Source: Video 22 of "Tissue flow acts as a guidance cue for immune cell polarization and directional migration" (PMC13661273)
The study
The authors culture pieces of the anterior ventral blood island region from stage-18 Xenopus laevis embryos. Each explant holds ectoderm and the mesoderm that gives rise to embryonic myeloid (EM) cells, the first immune cells of the embryo. They study how EM cells move among ectodermal cells.

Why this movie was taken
It is part of a protrusion assay looking at individual EM cells close to the ectoderm margin. The explant sits on a dish coated with little fibronectin (0.5–0.6 µg/ml instead of 10 µg/ml), which changes how the ectoderm attaches and spreads. EM cells are magenta to white (fluorescent label, probably injected dextran; not stated for this movie). The grey transmitted-light image shows the unlabelled explant tissue. Single panel, confocal microscope, one frame every 2 min; the printed clock (read as h:min) runs from 01:48 to 04:14. Scale bar 50 µm.

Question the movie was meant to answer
How do the shape and protrusions of an EM cell near the explant edge relate over time to the movement of the ectoderm next to it?

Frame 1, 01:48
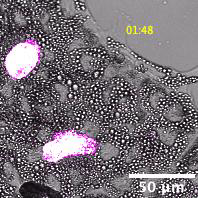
This explant pairs two tissues: a sheet of ectodermal cells and the embryonic myeloid (EM) cells dispersed among them. The ectodermal cells are packed with refractile yolk platelets, and the smooth grey ovals in each are probably nuclei, where yolk is excluded. At the free margin they thin into yolk-poor borders, probably lamellae, facing bare dish. In the Xenopus gastrula, ectoderm adheres to fibronectin and uses α5β1 integrin to assemble it (PMC2871791); the stage-18 ectoderm here probably also spreads by pulling on it through integrins. Sparse fibronectin should weaken that grip, so the sheet may advance poorly, stall or retract. The test is whether an EM cell protrudes and migrates on its own programme, or whether its shape follows the movement of its ectodermal neighbours.

At 01:48 the ectoderm is attached and continuous around two labelled EM cells in different states. One is compact and oval, about 30 µm long, without an obvious protrusion. The other, several tens of micrometres behind the margin, is stretched to about 40 µm and gently curved. Its dimmer end, toward the explant edge, may be a thin protrusion, since a cytoplasmic dye would look weaker there, though saturation of the cell body could hide finer extensions. The elongation could reflect active polarity or squeezing between neighbours; a single frame cannot tell which, nor whether the margin is moving.

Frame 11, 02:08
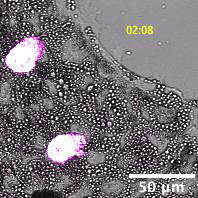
The ectoderm is now retracting, as expected if its integrin grip on sparse fibronectin loses to the sheet's own contractility. Its margin withdraws about 12 µm, faster in the second ten minutes. Deeper yolk and nuclei follow by only some 7–10 µm, so the tissue behind the edge is probably being compressed as well as carried inward.

The deeper EM cell shortens from about 40 to 30 µm. It first keeps a dim, irregular front that bends around the adjacent ectodermal nucleus at 01:58, then withdraws it, ending with only small lobes. Its rear barely moves, while its front recedes in step with that nucleus. This coupling favours neighbours pushing the front back or removing its space, though an independent protrusion cycle could look similar.

The other EM cell argues against purely passive behaviour: it extends a dim, irregular front by 01:54–01:58, then broadens and shifts slightly toward the margin, against local tissue flow. EM cells thus probably remain protrusive during retraction.

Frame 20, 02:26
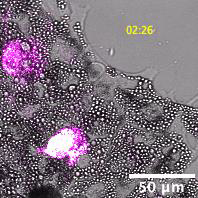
The ectoderm keeps moving inward, and both EM cells round up and then protrude again while it does so. Marginal yolk and deeper nuclei shift inward by about 7–12 µm, sliding obliquely, but the outline facing the EM cell gives way by only about 3 µm. Pointed, yolk-free processes hold a corner of the margin against the dish and are drawn out as the tissue behind them leaves, so they are probably residual attachments. The sheet is thus under tension near its edge, without clear further compression.

Both EM cells are compact around 02:14–02:16. By 02:24 each has a dim front facing the margin, and at 02:26 the deeper cell also shows a front lobe beside the ectodermal nucleus and a short rear spike. The focal plane seems to shift in that same frame, so the lobe and spike could be thin processes that had lain out of focus. The cell body stays nearly in place as that nucleus slides inward, so it advances relative to the ectoderm. This weakens my earlier push-back reading: a protrusion cycle, probably actin-driven, continues without an obvious pause in tissue flow.

The other cell's abrupt fading by 02:26 probably reflects the focal shift, since faint haze also appears over neighbouring tissue; dye leakage from damage remains possible.

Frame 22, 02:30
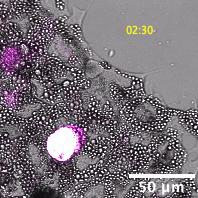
The deeper EM cell draws back its front while the ectoderm's edge begins to give way at one corner. The rear spike and the lobe beside the ectodermal nucleus are gone by 02:28; both were seen only at 02:26, when the focal plane shifted, so their loss may be partly optical. The broader front toward the margin is still about 8 µm deep at 02:28 and narrows to a dim rim of about 4 µm by 02:30, leaving an almost smooth oval. The body stays in place, and the cell probably thickens as cortical actomyosin tension draws the extension in.

The ectoderm retracts unevenly. Yolk and nuclei near the anchored corner move inward about 3–4 µm in four minutes, roughly twice their previous average speed, whereas the middle of the margin and the tissue between it and the EM cell move by about 1 µm or less. The corner is thus being pulled in while its pointed attachments still hold. The EM front shrinks before any large movement of the ectoderm ahead of it, which favours an intrinsic protrusion cycle, although local crowding or lost traction is possible.

The other EM cell keeps fading, and a separate labelled patch appears nearby. Movement out of the focal plane remains likeliest, so its shape cannot be judged.

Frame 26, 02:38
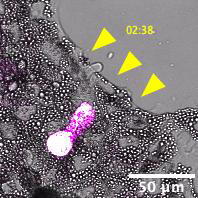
The deeper EM cell now drives a large protrusion toward the margin while the ectoderm's retraction sharply speeds up in the opposite direction. The EM body stays nearly fixed. The front begins to point outward by 02:34, gains about 10 µm by 02:36, then slows; by 02:38 the arm is some 25 µm long with a brighter, rounded end. The body shrinks from about 25 to 19 µm across, so cytoplasm is probably flowing into the arm, driven by actin polymerisation, contractile pressure or both.

The ectoderm loses its long pointed edge anchors by about 02:34, and marginal yolk retracts 10–14 µm in eight minutes, about 1.5 µm/min, while tissue ahead of the EM cell moves 6–7 µm and tissue beside its body only about 2 µm. A rounded, yolk-free patch that lay just inside the margin at 02:30 stands out as a bulge by 02:36, so retraction has probably exposed or squeezed out part of a marginal cell; a bleb is also possible.

Compression along this axis should shorten a passive cell, so active protrusion is likelier, perhaps helped by loosened ectodermal contacts or lateral squeezing. Fast retraction therefore does not suppress protrusion: the arm grows within minutes of the margin letting go.

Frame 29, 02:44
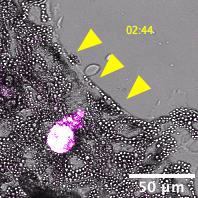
The EM cell completes its protrusion and then takes it back. By 02:40 the arm's end swells and saturates while a narrower neck joins it to the body, so cytoplasm has probably been driven forward past the point where a cell commits to moving. The cell does not follow through. The arm shortens at 02:42, and by 02:44 it is thin, knobbly and dim, while the body has regained about 2 µm in width, suggesting its contents flowed back. The body gains only 2–3 µm toward the margin.

The ectoderm in front retracts throughout, by some 8–10 µm at the edge and 7–10 µm in the tissue ahead of the arm, as fast as in the preceding minutes. The tip first holds its ground against this flow, then recedes with it. Contraction within the arm, crowding from in front, or both could explain the collapse.

The margin becomes straighter, suggesting tension along it. Its yolk-free bulge persists and narrows at its base as the edge leaves, so an adherent remnant pinching off now fits better than an ordinary bleb.

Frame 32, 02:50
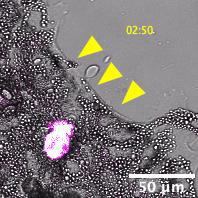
The EM cell gives up its failed arm and then pushes out a shorter, broader front while the ectoderm keeps carrying tissue inward. By 02:46 the arm has shrunk to a dim stub. At 02:48 a wide lobe spreads from the stub as the body narrows, and by 02:50 the lobe is nearly as bright as the body. Cytoplasm has probably refilled it, driven by cortical contraction, actin growth or both. The cell is now a stout oval about 30 µm long, but its front ends some 10 µm behind the old arm tip.

The margin retracts about 4–6 µm, more slowly than in the 02:30–02:38 surge. The cell's rear shifts 4–5 µm inward, close to its neighbouring ectodermal nucleus. The body, earlier almost fixed, is thus now apparently carried with the sheet, while its front still remodels locally. Lateral squeezing could contribute to that shape.

The yolk-free bulge barely moves as the edge around it recedes, further supporting an adherent remnant.

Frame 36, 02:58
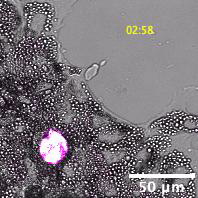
The EM cell withdraws its second front and rounds up as the ectodermal margin's retraction slows. The broad lobe narrows at 02:52 and is a short nub by 02:54–02:56. By 02:58 the cell is about 27 by 22 µm with only a blunt tip, probably because cortical tension has drawn its contents back. Its rear slips inward by roughly 3 µm, so most of the shortening comes from the front.

The margin facing the EM cell moves inward only some 2–4 µm in eight minutes, while ectodermal nuclei behind it shift about 4–6 µm. That fits compressed tissue relaxing or still being drawn inward, rather than the edge crowding it. Protrusion loss therefore does not require fast retraction; lost front traction or an intrinsic cycle explains it as well.

Elsewhere the sheet no longer moves uniformly. Yolk-rich cells at one flank edge slightly toward the margin, and at the other a yolk-poor gap opens between marginal cells, suggesting tension across their contact. Faint outlines beyond that flank could be new lamellae, so spreading may be resuming there.

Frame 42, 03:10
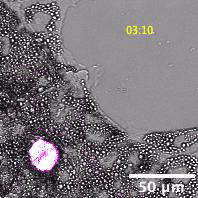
The EM cell stops extending toward the margin and stays rounded while it drifts about 9–10 µm inward. At 03:00 it briefly forms corners, on its inward side and toward its rear, then becomes a near-circle about 23–25 µm across, with only shallow changes of outline. Ectodermal nuclei beside it move some 4–6 µm and those near the margin up to about 12 µm, so tissue flow probably carries it, though some backward movement of its own is possible.

This rounding outlasts the earlier ones. From 03:04 a dim diagonal bar, about 10 µm long, sharpens inside the cell. It could be a metaphase plate excluding dye, making this mitotic rounding, but detector saturation leaves that tentative.

The ectoderm's behaviour splits along the margin. One flank tightens abruptly into a straight edge by 03:10, the edge facing the EM cell comes to rest, and the other flank advances about 3–4 µm. At 03:08–03:10 the first faint, thin processes reach about 10 µm onto the dish beside the yolk-free bulge, so spreading may be starting there. Two readings need correcting: the bulge is drawn back into the margin rather than pinching off, and the tightened flank's faint outlines disappear, so spreading was not resuming on that side.

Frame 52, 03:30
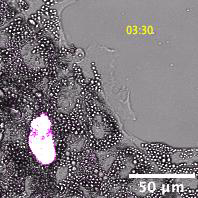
The ectoderm now reverses from retraction to local advance, and the EM cell leaves its rounded state about ten minutes later. Thin, ruffled lamellae spread beyond the central margin, and from about 03:14 the tissue behind them moves outward. The large ectodermal nucleus ahead of the EM cell travels roughly 12 µm by 03:30 at a fairly steady 0.7–0.8 µm/min, and the nucleus beside the EM cell about 7 µm. The tight flank still retracts by about 14 µm, so only part of the sheet has regained net traction, probably through new integrin adhesions.

The EM cell stays round, and nearly in place, until 03:22. It pushes out a dim lobe at 03:24, fills it by 03:26 and is about 40 µm long by 03:30, its rear drawn forward some 5 µm. This order fits ectodermal advance opening space or supplying traction, though earlier protrusions formed during retraction.

My mitosis reading weakens: the single dim bar persists until about 03:24 while the lobe begins from one side, more like a bleb or protrusion than anaphase. The dim-flanked neck at 03:30 still leaves late division possible.

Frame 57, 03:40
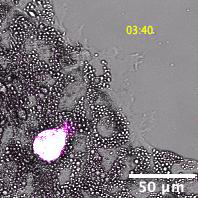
The EM cell gives up one front and builds another aimed more directly at the margin, while the ectoderm ahead keeps advancing. The first lobe narrows at 03:32 and is reduced to a dim stub by 03:34, leaving the cell broad and nearly round. A dim lobe appears at 03:36, turned roughly 45° toward the margin, and is filled by 03:38. By 03:40 its outer end is dim again, either because contents are flowing back or because a thinner extension remains. The body ends up some 3–5 µm closer to the edge.

Ruffled lamellae now line more of the margin. Marginal yolk moves outward about 5–7 µm, but the nuclei behind it only 3–4 µm and tissue beside the EM cell 2–3 µm, so the sheet is probably being stretched from its edge. That tension could orient the new front, though chance reorientation is possible. The lower flank still retracts.

The first lobe's return into a single body argues strongly against the division I had left open.

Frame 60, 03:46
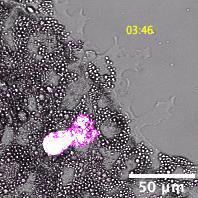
The EM cell now turns protrusion into migration, something its earlier fronts barely achieved. The dim extension at 03:40 proves to be a thin new front rather than contents flowing back. By 03:42 it widens into a lobe, and by 03:46 into a fan roughly 25 µm across, with a small point toward the margin. Its speckled, weaker signal and partial overlap with an ectodermal nucleus suggest a thin layer sliding over or under ectodermal cells, probably spread by branched actin. The fan brightens while the body narrows from about 25 to 18 µm, so cytoplasm is probably moving forward, helped by rear contraction.

The cell's rear advances some 7–8 µm, whereas nearby ectoderm shifts only about 2–4 µm, so tissue flow cannot account for most of this movement. Ectodermal lamellae meanwhile reach tens of micrometres onto the dish, with the yolk-filled edge following slowly. Outward tension or loosened packing could favour this broader front, but the timing alone does not prove it.

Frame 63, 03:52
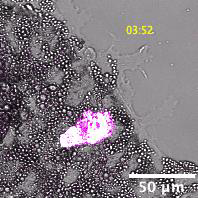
The EM cell now migrates persistently, carrying its whole body outward rather than cycling between front and retraction. Rear and front each advance about 12 µm in six minutes, close to 2 µm/min, and the cell holds a length of 40-odd µm. Ectoderm beside it moves only 2–4 µm, so most of the displacement is the cell's own. Cytoplasm fills the fan, first along one side and the leading rim, while the rear narrows and becomes squared off; actin growth in front with actomyosin contraction behind is the likely engine. A dim patch inside the fan stays nearly fixed as the cell advances past it, suggesting thin cytoplasm crossing an obstacle.

By 03:52 the front covers much of an ectodermal nucleus near the margin, supporting sliding over or under its neighbours. It is now about 15 µm from the yolk edge. One far-reaching ectodermal lamella loses its distinct rim while others keep ruffling, yet marginal yolk still advances, so outward ectodermal movement and EM migration continue together.

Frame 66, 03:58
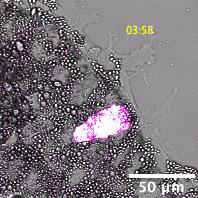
The EM cell keeps migrating toward the margin at about 2 µm/min, while its ectodermal neighbours move out only about 4 µm in six minutes. Its rear advances some 10 µm and its front 13 µm, narrowing its distance from the yolk edge to about 6 µm.

The cell is reorganising as it goes. By 03:54 a dim neck with a side notch separates a bulky front from the rear, and the rear then shrinks and tapers. The neck lags behind the front and moves only slightly faster than the tissue, so the cell is probably squeezing through a tight spot between ectodermal cells, with rear contraction driving cytoplasm forward. The fan's back corner is absorbed, leaving a single streamlined front. A dim leading rim about 5 µm deep at 03:58 suggests a thin protrusion still probing ahead.

A yolk-free oval, probably an ectodermal nucleus, emerges behind the departing rear, again favouring passage over or under neighbours. Ectodermal lamellae still ruffle and send out fine processes, so permissive spreading persists alongside EM migration.

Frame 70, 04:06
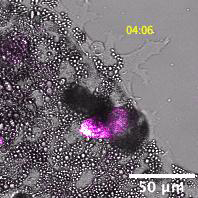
The EM cell's run stalls just inside the ectoderm edge, and the cell begins to shorten. The front gains about 3 µm by 04:02, then loses some of that by 04:04, while the rear advances some 4–5 µm, becomes blunter and fills the old neck. Rear contraction is thus probably still pushing cytoplasm forward without matching growth at the front.

The ectodermal lamella directly ahead withdraws over the same minutes, and the nearby yolk edge stops advancing or recedes slightly, although another lamella higher along the margin keeps reaching outward. Nuclei farther back still move outward, by about 3–5 µm, so tissue may be packing up slightly behind the stalled edge. Lost local traction or crowding could explain the EM cell's pause; so could an intrinsic pause or the margin acting as a barrier.

At 04:06 an opaque, out-of-focus object shades the cell, so its apparent dimming and split are not evidence of damage or division, and its front cannot be judged.

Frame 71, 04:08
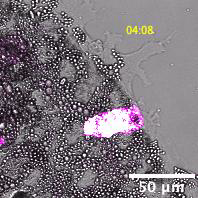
The EM cell is intact and has pushed its front up to the ectoderm edge, so the stall I described was brief. With the shading object gone, the cell is single and uniformly bright, about 45 µm long and 20 µm wide, which rules out division or dye loss as the cause of the earlier split. The rear has moved forward only some 2–3 µm, so front extension probably accounts for much of the regained length, though exactly when it resumed was hidden at 04:06.

The front is broad, dimmer and speckled, with a dark patch about 5 µm across inside it. This fits a thin, probably actin-rich protrusion spreading over or around an obstacle, although an internal vacuole is possible.

Ectodermal yolk at the margin shifts outward by about 1–2 µm. Fine lamellar processes lie on the dish just ahead of the EM cell, and the longer lamella higher along the margin still reaches outward, so renewed local spreading could be supporting the front.

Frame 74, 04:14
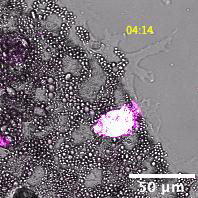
The EM cell briefly pushes past the yolk-filled ectoderm edge, then pulls back and shortens against it. By 04:10 a bright, rounded lobe about 6 µm wide reaches over the dish, or over thin ectodermal lamella there, on a dimmer neck. Its shape and speed fit a pressure-driven bleb. It recedes by 04:12 and is gone by 04:14, leaving a thin, dim front flattened along the margin. Lack of traction on sparse fibronectin, or resistance at the sheet's edge, could explain why it was not sustained.

The front ends about 3 µm behind its furthest reach while the rear moves some 8 µm forward, so the cell shortens from about 48 to 38 µm. Nearby ectodermal nuclei move about 4–5 µm, mostly outward, so tissue flow explains about half of the rear's advance and contraction of the cell probably the rest.

Ectodermal lamellae still spread ahead. Far behind, another labelled cell comes into view at the edge of the field, at least partly carried by the same flow. Across the movie, protrusions form during both retraction and advance, but sustained EM migration appears only after local ectodermal spreading resumes. This fits a permissive role, though one cell cannot prove it.

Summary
The explant couples a contractile, adhesive ectodermal sheet to migratory EM cells lying among or against its cells. On sparse fibronectin the ectoderm facing the tracked EM cell first loses ground, retracting from 01:48 to about 03:08. Pointed attachments nearly hold this edge from 02:10 to 02:30; once they give way it retracts fastest, at about 1.5 µm/min, until 02:44. During this phase the EM cell cycles: it pushes a front toward the margin, fills it with cytoplasm and withdraws it. Its largest arm, about 25 µm at 02:38, collapses by 02:44 with almost no body advance. The cell then rounds up, drifts inward with the tissue until 03:10 and stays round until 03:22.

Thin ectodermal processes reappear from about 03:10, and the nearby sheet advances from about 03:14, although one flank keeps retracting until about 03:58. The EM cell protrudes again from 03:24, reorients at 03:36 and, from about 03:42 to 03:58, migrates at up to 2 µm/min, faster than its neighbours. It stalls near the edge, briefly crosses it at 04:10, and ends shortened against it at 04:14. Actin growth, actomyosin contraction and integrin grip are the probable machinery, but none is labelled.

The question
The movie answers this partly. Protrusion does not simply follow ectodermal direction: the EM cell extends its longest arm toward the margin during the fastest retraction (02:38, where the authors' arrowheads mark the retracting edge). What differs is the outcome. Fronts made during retraction collapse (02:44, 02:58) and the cell ends up round (03:10), whereas about ten minutes after local advance begins it protrudes again, and later builds a broad front and moves its whole body (03:46–03:58, shown at 03:52). The order, spreading before migration, fits a permissive or guiding ectoderm. One fully tracked cell, one reversal and no direct manipulation of the ectoderm cannot establish cause; an intrinsic cycle remains possible. In the authors' comparison (Supplementary Video 20) the sheet on diluted fibronectin stays much smaller than on normal fibronectin, yet EM cells still disperse through it, so slowed spreading does not abolish their migration.

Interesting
First, most EM fronts point toward the free margin, even against tissue flow (02:38). A tension, packing or chemical cue from the edge might polarise the cell. Confidence is moderate to low. Protrusion angles could be measured in many cells, then after cutting a second edge or locally relaxing ectodermal myosin.

Second, the EM cell stays round for about 20 minutes with a dim internal bar (03:10), then protrudes again without dividing. Loss of traction, compression or an aborted mitosis could explain this. Rounding is clear, the bar's identity is not. A histone label with unsaturated imaging would test it.

Third, the EM cell overlaps ectodermal nuclei, narrows to a neck (03:54), yet does not remain beyond the edge (04:10–04:14). It probably glides over or under ectoderm. Its retreat need not mean that EM cells avoid bare dish: on diluted fibronectin in Supplementary Video 20, many have left the sheet by 895 minutes of that movie's clock. Overlap is fairly secure; whether age, traction or chance kept this cell back is speculative. Z-stacks with membrane labels, and following edge cells for many hours, would test both.

